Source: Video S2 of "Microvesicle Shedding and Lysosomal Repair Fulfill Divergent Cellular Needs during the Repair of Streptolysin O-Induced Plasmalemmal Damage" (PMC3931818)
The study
The authors expose cultured human cells to streptolysin O (SLO), a bacterial toxin that makes pores in the plasma membrane, and use live confocal imaging to study how the cells respond to and repair the damage. SLO is activated with the reducing agent DTT before use.

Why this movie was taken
It is the no-toxin control for a companion movie of cells given SLO plus DTT. Here HEK 293 cells, transiently transfected with annexin A1-YFP (shown in yellow), receive DTT alone. Annexin A1 is a protein that binds membrane phospholipids when calcium is high; it is cytoplasmic at resting calcium and moves to the plasma membrane when intracellular calcium rises. Brightness differs between cells. Single panel, laser scanning confocal, 63x oil lens; the methods give 25°C in buffer with 2.5 mM calcium. The time-lapse spans 2643 s (about 44 min); about 300 distinct images, so roughly 9 s apart (calculated, not stated). No clock or scale bar is visible in the frames supplied.

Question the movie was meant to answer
What do the cells and their annexin A1 signal do over this period with DTT but no toxin, and is any labelled material released from the cells?

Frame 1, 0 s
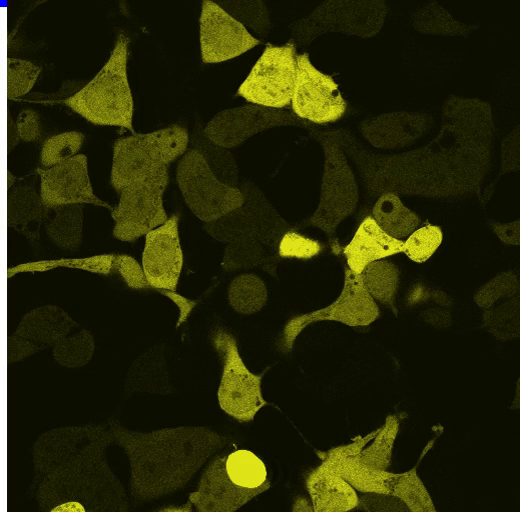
These HEK 293 cells keep annexin A1-YFP soluble in the cell interior, the state expected when plasma membranes are intact and cytosolic calcium is low. The cells pump calcium out to hold it near 100 nM, against 2.5 mM in the buffer. From other work, a pore such as SLO lets calcium rush down that gradient. Annexin A1 then binds acidic phospholipids on the inner face of the membrane, where it helps seal off damage, and injured cells can shed membrane blebs or vesicles. The probe thus works as both a calcium-driven damage sensor and a tag for released material. Here the cells get only DTT, which tests whether the reductant alone, or handling and imaging, triggers any of this.

At the start, the probe fills cell bodies and thin processes evenly, with no sustained bright rim at cell edges. It is excluded from small round vacuoles and organelles, and it appears to enter at least some nuclei, whose outlines are faint. Transient transfection explains the wide range in brightness; dark areas may hold untransfected cells or empty substrate. Most cells are spread and attached. A few are rounded and very bright, perhaps from high expression, mitosis or poor health. A few fine surface projections are present, but I see no clear cloud of labelled vesicles.

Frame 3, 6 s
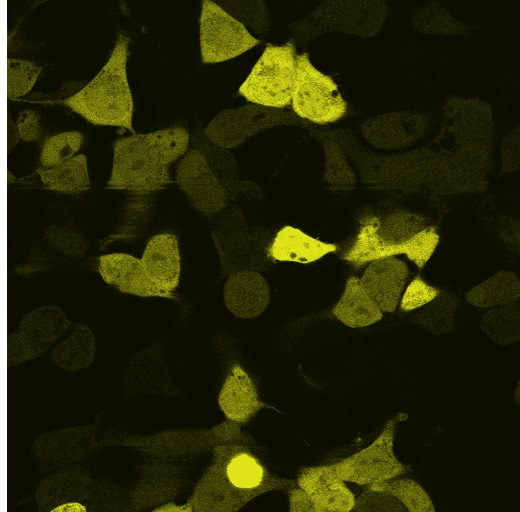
The cells show no injury response here: annexin A1-YFP stays soluble throughout their cytoplasm, with no bright rim at the plasma membrane and no clear release of labelled vesicles, so calcium probably remains low.

The dramatic reshaping is not cell movement. Cells above a sharp seam in the scan are nearly unchanged, while those below it switch outline at once, far faster than HEK cells retract or crawl. The focal plane evidently jumped mid-scan, perhaps from refocusing or from adding solution; the frames cannot say which.

The new section probably lies higher in the cells. Spread processes drop out, the round, dim cell shows a wider profile, and a former blur beside the bright cluster becomes a sharp, well-filled cell. One bright cell that looked compact at the start is now tapered and contains vacuoles, so its earlier blocky shape partly reflected section height and was not evidence of poor health.

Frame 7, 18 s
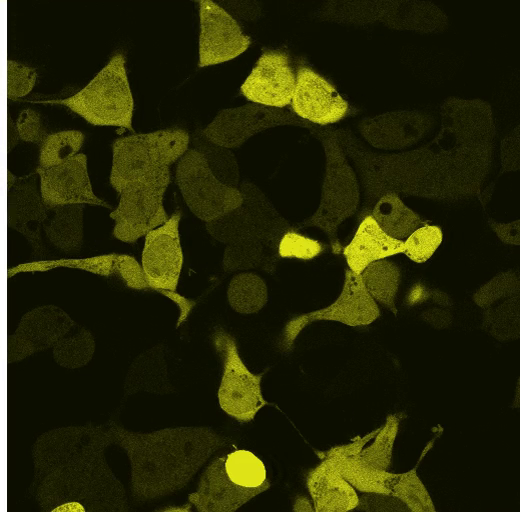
The cells still hold annexin A1-YFP soluble in their cytoplasm, with no continuous bright rim at the plasma membrane and no clear shower of labelled vesicles, so nothing here suggests sustained calcium entry in DTT.

The spread processes are back within 12 s, too fast for HEK cells to regrow them. The round, dim cell is narrower again and the tapered bright cell blocky, as expected if the section has returned to a lower level where the cells spread on the substrate. This reversal supports the earlier focus-jump reading. The topmost cells are now the displaced ones: the bright pair loses its pointed upper tips to blur and its triangular neighbour is cut to a narrower profile, so the section was probably still moving as the scan began.

This level shows a thin strand running from the pear-shaped cell to the cluster below, joining fragments visible at 6 s. It could be a retraction fibre or an intercellular bridge; its label does not show whether the two cytoplasms connect. Several nuclei contain probe at near-cytoplasmic brightness, and the darker spots inside them are probably nucleoli. One bright speck in the topmost triangular cell lies in that displaced section and is too isolated to count as membrane recruitment.

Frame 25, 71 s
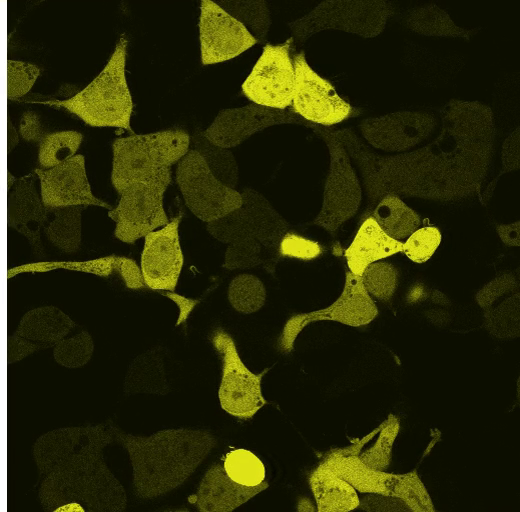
The cells keep annexin A1-YFP soluble for this further minute in DTT, so there is still no sign of the lasting calcium rise that would carry it to the plasma membrane. Their cytoplasm stays filled around vacuoles, and no bright rim develops. The lone speck in the topmost triangular cell is absent by 24 s, when that cell's earlier section is restored along with the bright pair's pointed tips, so it probably belonged to the displaced level and says little about membrane recruitment.

All the cells brighten briefly near the end. Those in the lowest part of the field rise by about 16% at 59 s and those higher up by roughly 10–18% at 71 s, when the lower ones are already fading. Unrelated cells brightening in scan order, with cytoplasm and vacuoles otherwise unchanged, points to illumination, detection or focus and not to a cell response. The strand below the pear-shaped cell is most visible during this pulse and fades at 71 s, so its change does not show growth or breakage.

Fine hairs at the cell edges are probably filopodia or retraction fibres. Two labelled hooks lie just beyond cells, and a small round profile appears beside the dim cell under the brightest oval cell at 71 s. These may be protrusions cut in cross-section; none can be called shed material.

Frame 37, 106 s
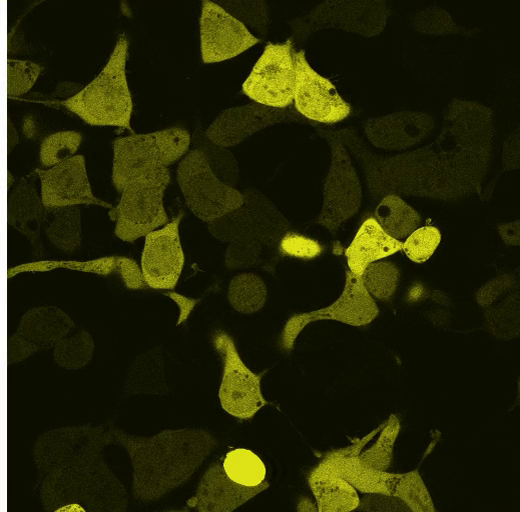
The cells still hold annexin A1-YFP soluble, so calcium probably stays near rest after almost two minutes in DTT. Cytoplasm remains filled around vacuoles and no cell builds a lasting rim at its plasma membrane.

The cells are about 5–17% dimmer by 106 s than at 71 s, but most of this is the end of the brief brightening seen then: the signal falls fastest by 88–94 s, in all cells together, and at 106 s is within about 6% of its starting value. The drop brings no membrane gain or labelled haze outside the cells, so it gives no sign of leakage through damaged membrane; the small remainder could be photobleaching or focal drift. Drift is supported by the nuclear outline sharpening in the bean-shaped cell while a small dim profile near the left-hand vacuolated cell shrinks to a blur.

The two labelled hooks stay put beside their cells, though the one near the spindle-shaped cell changes from a simple loop to a more branched form. A free particle this small should diffuse away within seconds, so both are probably tethered protrusions or substrate-bound remnants. The small round profile beside the dim cell also persists, without multiplying. I see no new shedding.

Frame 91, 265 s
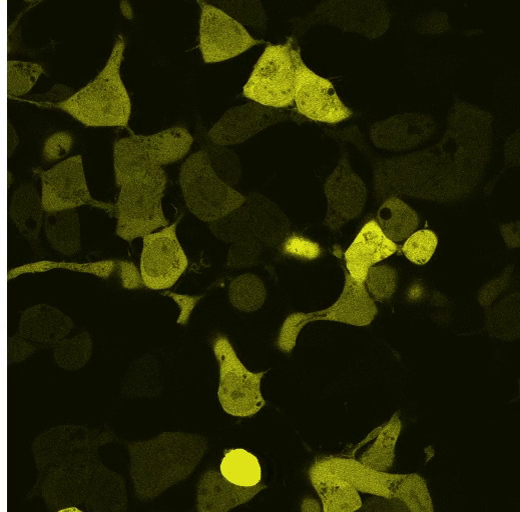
The cells still hold annexin A1-YFP soluble more than four minutes into DTT, so sustained calcium entry remains unlikely. Cytoplasm stays filled around vacuoles, and no cell builds a lasting bright rim at its plasma membrane.

The cells do make small, gradual shape changes, as living adherent cells commonly do through actin remodelling. The small cell fragment below the spindle-shaped cell becomes more forked, and that cell's neighbouring hook spreads into several curled threads. These threads stay local, which favours tethered or substrate-bound membrane over freely released vesicles.

Some changes probably reflect slow focal drift: the left-hand vacuolated cell becomes smaller and blurred, while a vacuole appears in the neck of the pear-shaped cell. The stalk of a protrusion in the lower cluster fades, leaving an isolated-looking tip by 186 s; retraction, breakage or loss of focus could explain this. The small profile beside the dim cell also disappears. A few tiny specks near the cluster at 212–239 s are too sparse and brief to establish shedding.

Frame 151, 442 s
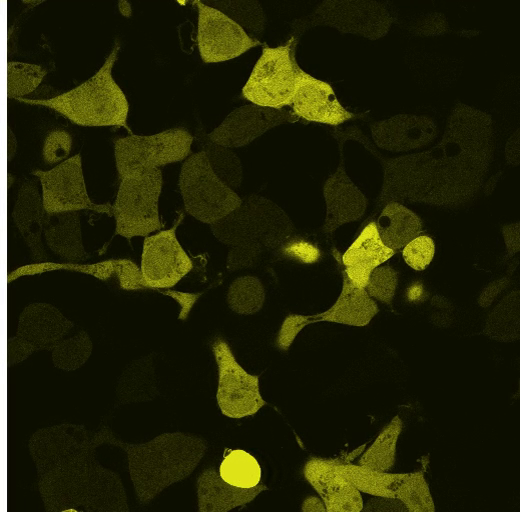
The cells still hold annexin A1-YFP soluble after seven minutes in DTT, with no lasting rim at the plasma membrane, so sustained calcium entry remains unlikely. Even the cells with sharp vacuoles keep their cytoplasm filled.

The edges are more active. A dim cell in the centre gains a slender process pointing toward the bright pair, while a dark gap opens beside it from about 324 s and widens steadily. Neighbours may be pulling apart and leaving a tether, or the section may have sunk toward the substrate. Some sinking is likely, because the strand from the pear-shaped cell returns, which makes its earlier fading loss of focus, not breakage.

Curled labelled threads lengthen beside the topmost triangular cell and a small loop forms on the brightest round cell, both persisting to 442 s. Like those near the spindle-shaped cell, they stay local and are probably retraction fibres or thin membrane tubes. A very bright body also enters at the field edge, against that triangular cell, from about 320 s and enlarges steadily. Such slow growth suits the margin of a strongly expressing neighbour better than a released vesicle, but most of it lies out of view. I see no clear spread of released vesicles. Several vacuoles look rounder or larger, but growth, fusion and focus cannot be separated.

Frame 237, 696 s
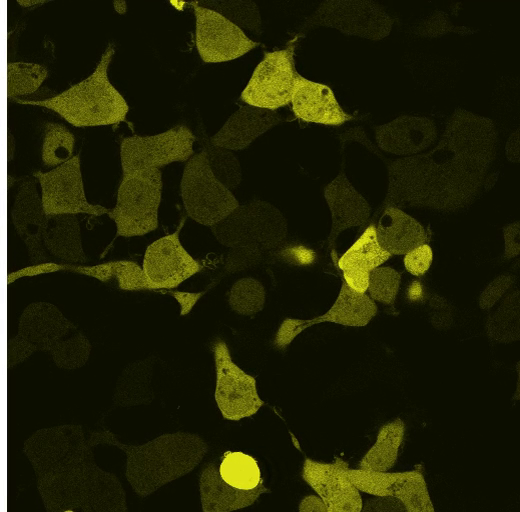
The cells still hold annexin A1-YFP soluble after more than eleven minutes in DTT, so there is no sign of sustained calcium entry. They keep remodelling their edges instead. The bright pair extends fine threads at its pointed tip from 484 s; these curl by about 611 s and look shorter by 696 s. Similar threads appear on the dim vacuolated cell beside the bright oval one from 528 s. They are probably filopodia or retraction fibres, and the lack of a spreading haze or vesicle cloud argues against general release.

In the lower cluster, the tapered cell becomes blunter and its side process disappears, which suggests partial retraction, although focus may contribute. The bright cell next to the vacuolated one develops a rounded lower lobe with a sharp boundary. This could be a bulge or an overlapping neighbour; its filled interior does not indicate annexin recruitment.

Two vacuoles in the large dim cell very probably fuse. They draw together, touch and form a waisted pair by about 584 s, lose the waist by about 655 s and share one oval outline at 696 s. A change of focus alone would not be expected to produce that ordered sequence. Membrane traffic inside this cell therefore continues normally, or at least actively, without drawing annexin to the vacuole surface.

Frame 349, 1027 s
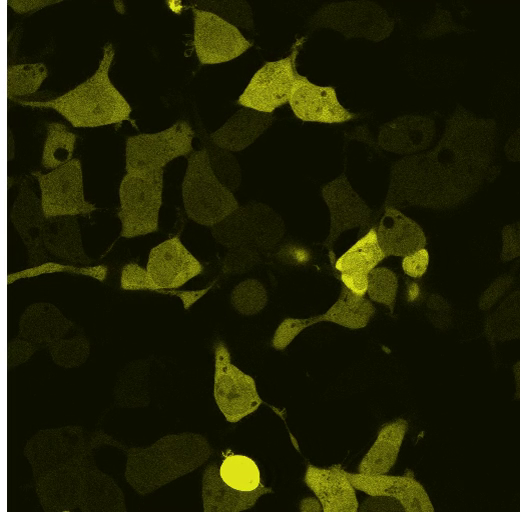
The cells still hold annexin A1-YFP soluble after 17 minutes in DTT, with no lasting rim at the plasma membrane, so sustained calcium entry remains unlikely. Signal falls slightly, probably from bleaching or focus.

The clearest change is the break in the long labelled process that runs to the cell beside the spindle-shaped one: it stays filled to about 930 s, then opens a gap over roughly 50 s that is complete by about 980 s. Both ends stay filled with probe and neither lights up at its membrane, which fits retraction, neighbours parting or a thin bridge leaving focus better than a rupture that admits calcium.

The large dim cell's merged vacuole rounds up from an oval into a single circle by about 885 s, as a newly fused compartment would, which strengthens the fusion reading.

The curled threads beside the spindle-shaped cell fade by about 861 s. The loop on the brightest round cell enlarges near 805 s, then becomes a compact tuft. The very bright body at the field edge stops enlarging by about 1000 s. A few isolated labelled fragments appear, one above the lower cluster from 805 s that stays almost in place. They could be pieces left on the substrate or protrusions crossing the section, so minor shedding cannot be excluded, but there is no general release.

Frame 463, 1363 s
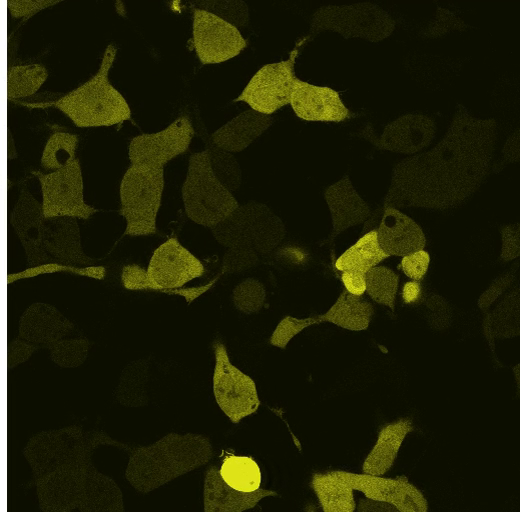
The cells still hold annexin A1-YFP soluble after almost 23 minutes in DTT, with no lasting rim at the plasma membrane, so sustained calcium entry remains unlikely.

The cells change place and shape individually now. The blurred small cell below the lower bright cluster becomes sharp and filled, as it did in the 6 s focus jump, while the bright cell that looked tapered in that jump keeps dimming, by about a third. A common rise or fall of the section would brighten or dim both, so at least one cell is moving within the dish; focal drift can explain only part of this. The upper-left triangular cell narrows by about a tenth and others by less, consistent with slow retraction.

The strand from the pear-shaped cell loses its link to the lower cluster: the lower segment thins and is undetectable from about 1240 s, while the beaded upper part keeps its probe. Retraction or loss of focus is likelier than damage.

The bright cell's lower lobe is now marked off by a clear boundary, which favours an overlapping neighbour, though a bulge remains possible.

Cells continue to remodel fine membrane. The tuft on the brightest round cell opens into separate threads, and new curls appear beside the polygonal cell from about 1195 s. The very bright body at the field edge recedes slowly, as a neighbour's margin might. The fragment above the lower cluster disappears, and only rare, brief specks follow, so there is no evidence of general release.

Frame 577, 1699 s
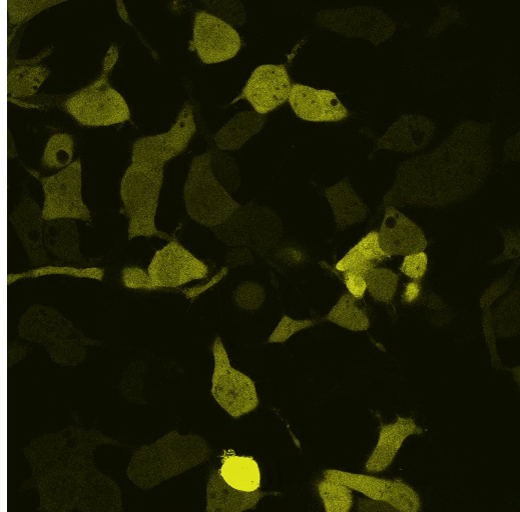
The cells still hold annexin A1-YFP soluble after 28 minutes in DTT. No plasma membrane gains a lasting rim, so sustained calcium entry remains unlikely.

The cells narrow more quickly in this interval. The upper-left triangular cell's profile loses about a quarter of its area, and the bright pair and the topmost triangular cell about a tenth each, while thin processes reappear at several margins. Retraction would do this; so would a section sinking toward the substrate beneath rounded cells, and the two probably combine. The isolated fragment below the lower bright cluster now joins a fine thread leading to a cell, so it was probably part of a tethered protrusion and not shed material. The pear-shaped cell's strand, however, stays separated and looks more beaded, which now favours retraction or breakage over loss of focus.

The left cell of the bright pair rounds up, and its upper process becomes fragmented and appears detached, probably through retraction. Its partner's vacuole, present since the start but nearly lost from about 1363 to 1416 s, is sharp again by 1445 s, so the gap was probably a focus or position change and not a new swelling. The very bright body at the field edge withdraws to a faint blur by about 1600 s. Curls beside the polygonal cell fade, the brightest cell keeps its tuft, and no vesicle cloud forms.

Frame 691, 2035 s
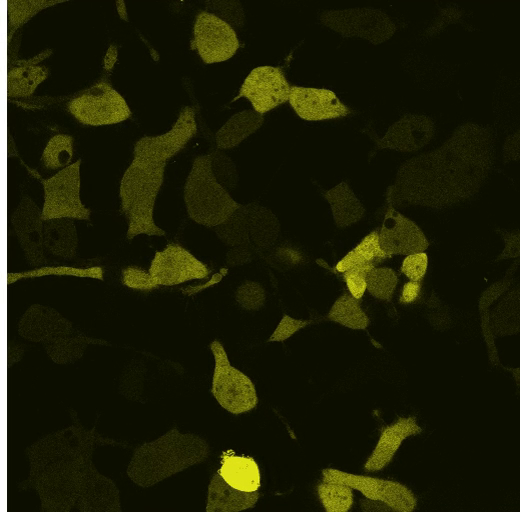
The cells still hold annexin A1-YFP soluble after almost 34 minutes in DTT, and no plasma membrane gains a lasting rim, so sustained calcium entry remains unlikely.

Their thin processes keep remodelling slowly. The short process on the spindle-shaped cell's neighbour develops a rounded tip from about 1867 s, and a knobbed stalk becomes clearer beside the bright cluster. Local swelling of retracting processes could explain both, though a focus change may expose the knobs. The pear-shaped cell's neck becomes blunter and its separated strand fades, again favouring retraction. The brightest cell's threads look clumpier, perhaps as they curl or bead, but remain attached.

The bright pair's right cell keeps its vacuole at a steady size, with no sign of swelling. At the upper-left triangular cell, the neck of the upper process dims to less than half its earlier signal, and a dark patch already faint at 1699 s spreads where it meets the cell body. The patch has soft edges, so it is probably a shoulder where the cell lifts out of the section, or a thinning process, more than a vacuole.

A short streak near the dim oval cell at 1979 s and isolated specks at 2035 s may be drifting debris or minor shedding. Their source is not visible, and no vesicle cloud follows.

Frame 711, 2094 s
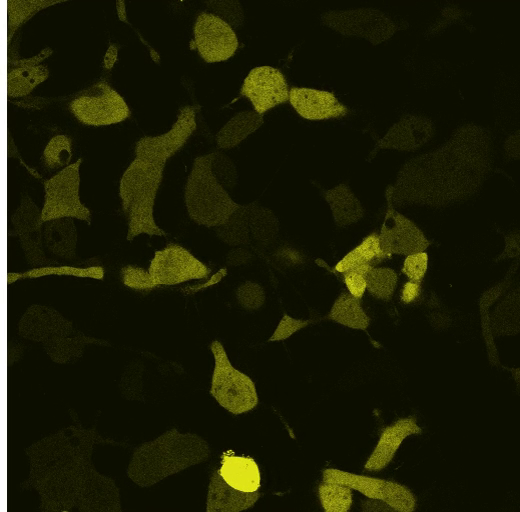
The cells still hold annexin A1-YFP soluble at almost 35 minutes in DTT, and none gains a rim at its plasma membrane, so calcium probably remains near rest.

The vacuole in the bright pair's right cell shrinks from about 2056 s and is only a faint remnant by 2094 s. Vacuoles in the left-hand vacuolated cell and the triangular cell of the bright cluster narrow too. The dark patch at the base of the upper-left cell's process widens into a dim shoulder and the neck above it loses more signal, which argues against a closed vacuole there and fits a process that arches above the section. Because several cells change together while very fine threads become traceable across the empty space below the bright pair, the section has probably sunk slightly toward the substrate. Vacuole shrinkage or emptying is possible but less likely.

The bright pair's left cell now has only a broken-looking remnant of its side process, through retraction or loss of focus. Specks near the dim oval cell disappear by 2094 s without multiplying, so there is still no sign of general release.

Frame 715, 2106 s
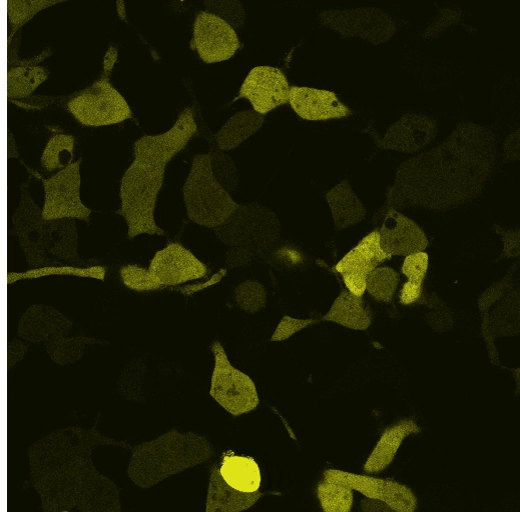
The cells still hold annexin A1-YFP soluble after 35 minutes in DTT, and no plasma membrane gains a bright rim, so calcium probably remains near rest.

Many cells change profile together within 12 s, which points to the section rising again from the low level reached at 2094 s. The vacuole in the bright pair's right cell is back and sharp, too fast for likely regrowth, so its disappearance was loss of focus and not emptying. The fine threads below the pair fade, and the blurred body left of the bright cluster brightens. Within the cluster, profiles that looked separate now meet: they may be lobes of single cells or touching neighbours, but they did not fuse in 12 s.

The pear-shaped cell's strand reappears as a smoother thread, so its fading by 2035 s was at least partly focal and was weak evidence for retraction. One faint speck appears below the cluster, with no general release.

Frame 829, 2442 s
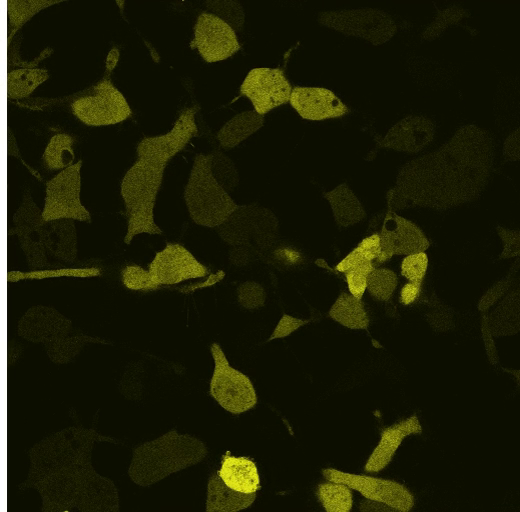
Most cells still hold annexin A1-YFP soluble after almost 41 minutes in DTT, with no general move to the plasma membrane, so calcium probably remains near rest. The brightest round cell is the exception to watch. Its even, saturated fill gives way from about 2240 s to a mottled interior with dark spots, and its profile shrinks by roughly a tenth. Its centre loses at least 17% of its signal by 2442 s, while other cells change little, so bleaching alone is unlikely. A section nearer its base, with organelles exposed as the signal leaves saturation, could explain this; so could real loss or redistribution of probe in a stressed cell, whose outer zone is now somewhat brighter than its centre. That zone is broad, not a thin membrane rim. The small knobs along the edge were already forming from its threads before the mottling, so they do not by themselves mark new blebbing. Earlier notes could not really judge this cell's annexin distribution while it was saturated.

Elsewhere, several cells narrow while fine threads reappear below the spindle-shaped cell and beside the dim lower-left cells, so the section has probably sunk again. The pear-shaped cell smooths its outline, and its strand breaks into fragments, through retraction or focus. Brief streaks near the long cell do not build into a vesicle cloud.

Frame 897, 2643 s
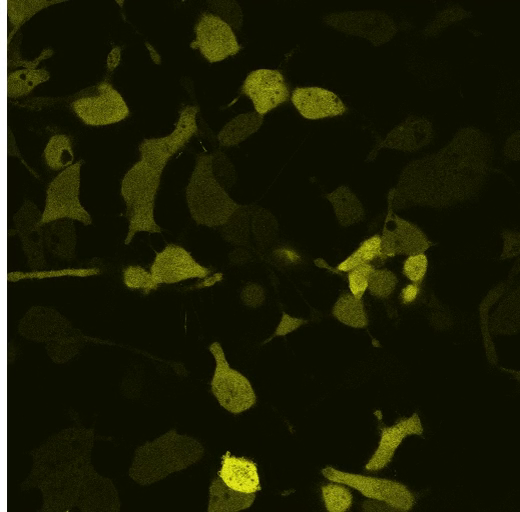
The cells end 44 minutes in DTT with annexin A1-YFP still soluble and vacuoles still standing out against filled cytoplasm. No plasma membrane gains a lasting rim, so calcium probably stayed near rest throughout. DTT, handling and imaging therefore did not reproduce a general injury response.

The late shape changes again fit sinking focus. The vacuole in the bright pair's right cell shrinks to a remnant by 2643 s as the fine thread below becomes traceable, repeating the reversible change at 2094 s. The bright cluster's profiles separate too, probably because the section passes below where lobes or neighbours meet, though slight retraction is possible.

The brightest cell stays mottled, with attached knobs but no rim or spreading blebs, which weakens the case for progressive injury. The streaks beside the long cell recur in the same gap, so they are more likely tethered threads or trapped debris than passing vesicles. Minor shedding cannot be excluded, but no general release occurs.

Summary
Annexin A1-YFP is a calcium-dependent membrane sensor. While calcium is low it stays soluble. From other work, a toxin pore would admit calcium and draw it to the plasma membrane. In DTT alone, HEK 293 cells kept it soluble from 0 to 2643 s, filling cytoplasm around vacuoles with no lasting membrane rim. Calcium therefore probably stayed low, though it was not measured.

The cells still changed. Fine threads curled at several margins, especially from about 265 to 1027 s. Two vacuoles in the large dim cell met and fused into one between about 584 and 655 s, then rounded up. A long process parted at about 930–980 s. Many cells narrowed, mainly after 1027 s; by 2537 s or later the profiles of the pear-shaped cell, both triangular cells and the bright pair were about 25–50% smaller than at the start. Focal shifts, clearest at 6–18 s and 2094–2106 s, explain part of this, as well as vacuoles that vanished and returned and the upper-left triangular cell's process neck, which faded by 2094 s and partly refilled by 2106 s. They recovered only some of the lost area, so real retraction probably contributes. All cells brightened for a moment at 59–71 s, in scan order, which is not a cell response. Otherwise signal fell slowly, probably through bleaching or focus. The brightest round cell looked evenly filled until about 2240 s because its signal was saturated, then showed a mottled interior.

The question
The cells retained annexin A1-YFP in their cytoplasm throughout, without general translocation to the plasma membrane; 0, 106, 1027, 2035 and 2643 s show this clearly for most cells. In a companion movie of a toxin-treated cell, by contrast, a bleb gains an obvious bright rim. The brightest cell cannot be judged while saturated, but shows no thin rim at 2643 s.

The cells released no visible vesicle cloud. Small isolated labelled spots, including tethered pieces, numbered 2–13 per frame with no sustained rise. Counted the same way in the toxin movie, they climbed from 4–12 in the first three minutes to about 20–33 after 2300 s, and a bright cell there was covered in blebs within five minutes. Minor release here is answered only partly: isolated fragments, streaks and specks appeared, though one fragment proved to be on a tether. A very bright body at the field edge beside the topmost triangular cell entered at about 320 s, was largest near 1000 s and had withdrawn by about 1600 s. That slow course suits a neighbouring cell's margin better than debris. One section every nine seconds or so would miss brief translocation or small, fast vesicles.

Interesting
1. Several cells made curled threads or tufts, seen beside the topmost triangular cell and on the brightest cell at 1027 s. These could be retraction fibres or membrane tubes, and might leave labelled fragments without pore damage. I am confident they formed, but unsure of their identity. Z-stacks with a membrane dye, actin label and actin inhibitors would test this.

2. Some nuclei appear to contain annexin A1-YFP at near-cytoplasmic brightness, clearest at 0 and 106 s. Native annexin A1 is reported in nuclei as well as cytoplasm (PMC9266233), so the fusion may enter at rest, or overexpression may promote it. Confidence is moderate, because out-of-focus cytoplasm contributes. A DNA dye, YFP alone and endogenous annexin staining would help, as would photobleaching of the nucleus to measure exchange.

3. The brightest cell lost at least 17% of its central signal between about 2240 and 2442 s while other cells changed little, then held steady. Bleaching alone does not fit. Expression or light stress, probe loss, or a section nearer its base could explain it, with organelles revealed as saturation eased. Its edge knobs were already present by about 2006 s, so confidence in stress is low. Lower laser power, a calcium indicator, a viability dye and cells sorted by expression would separate these.

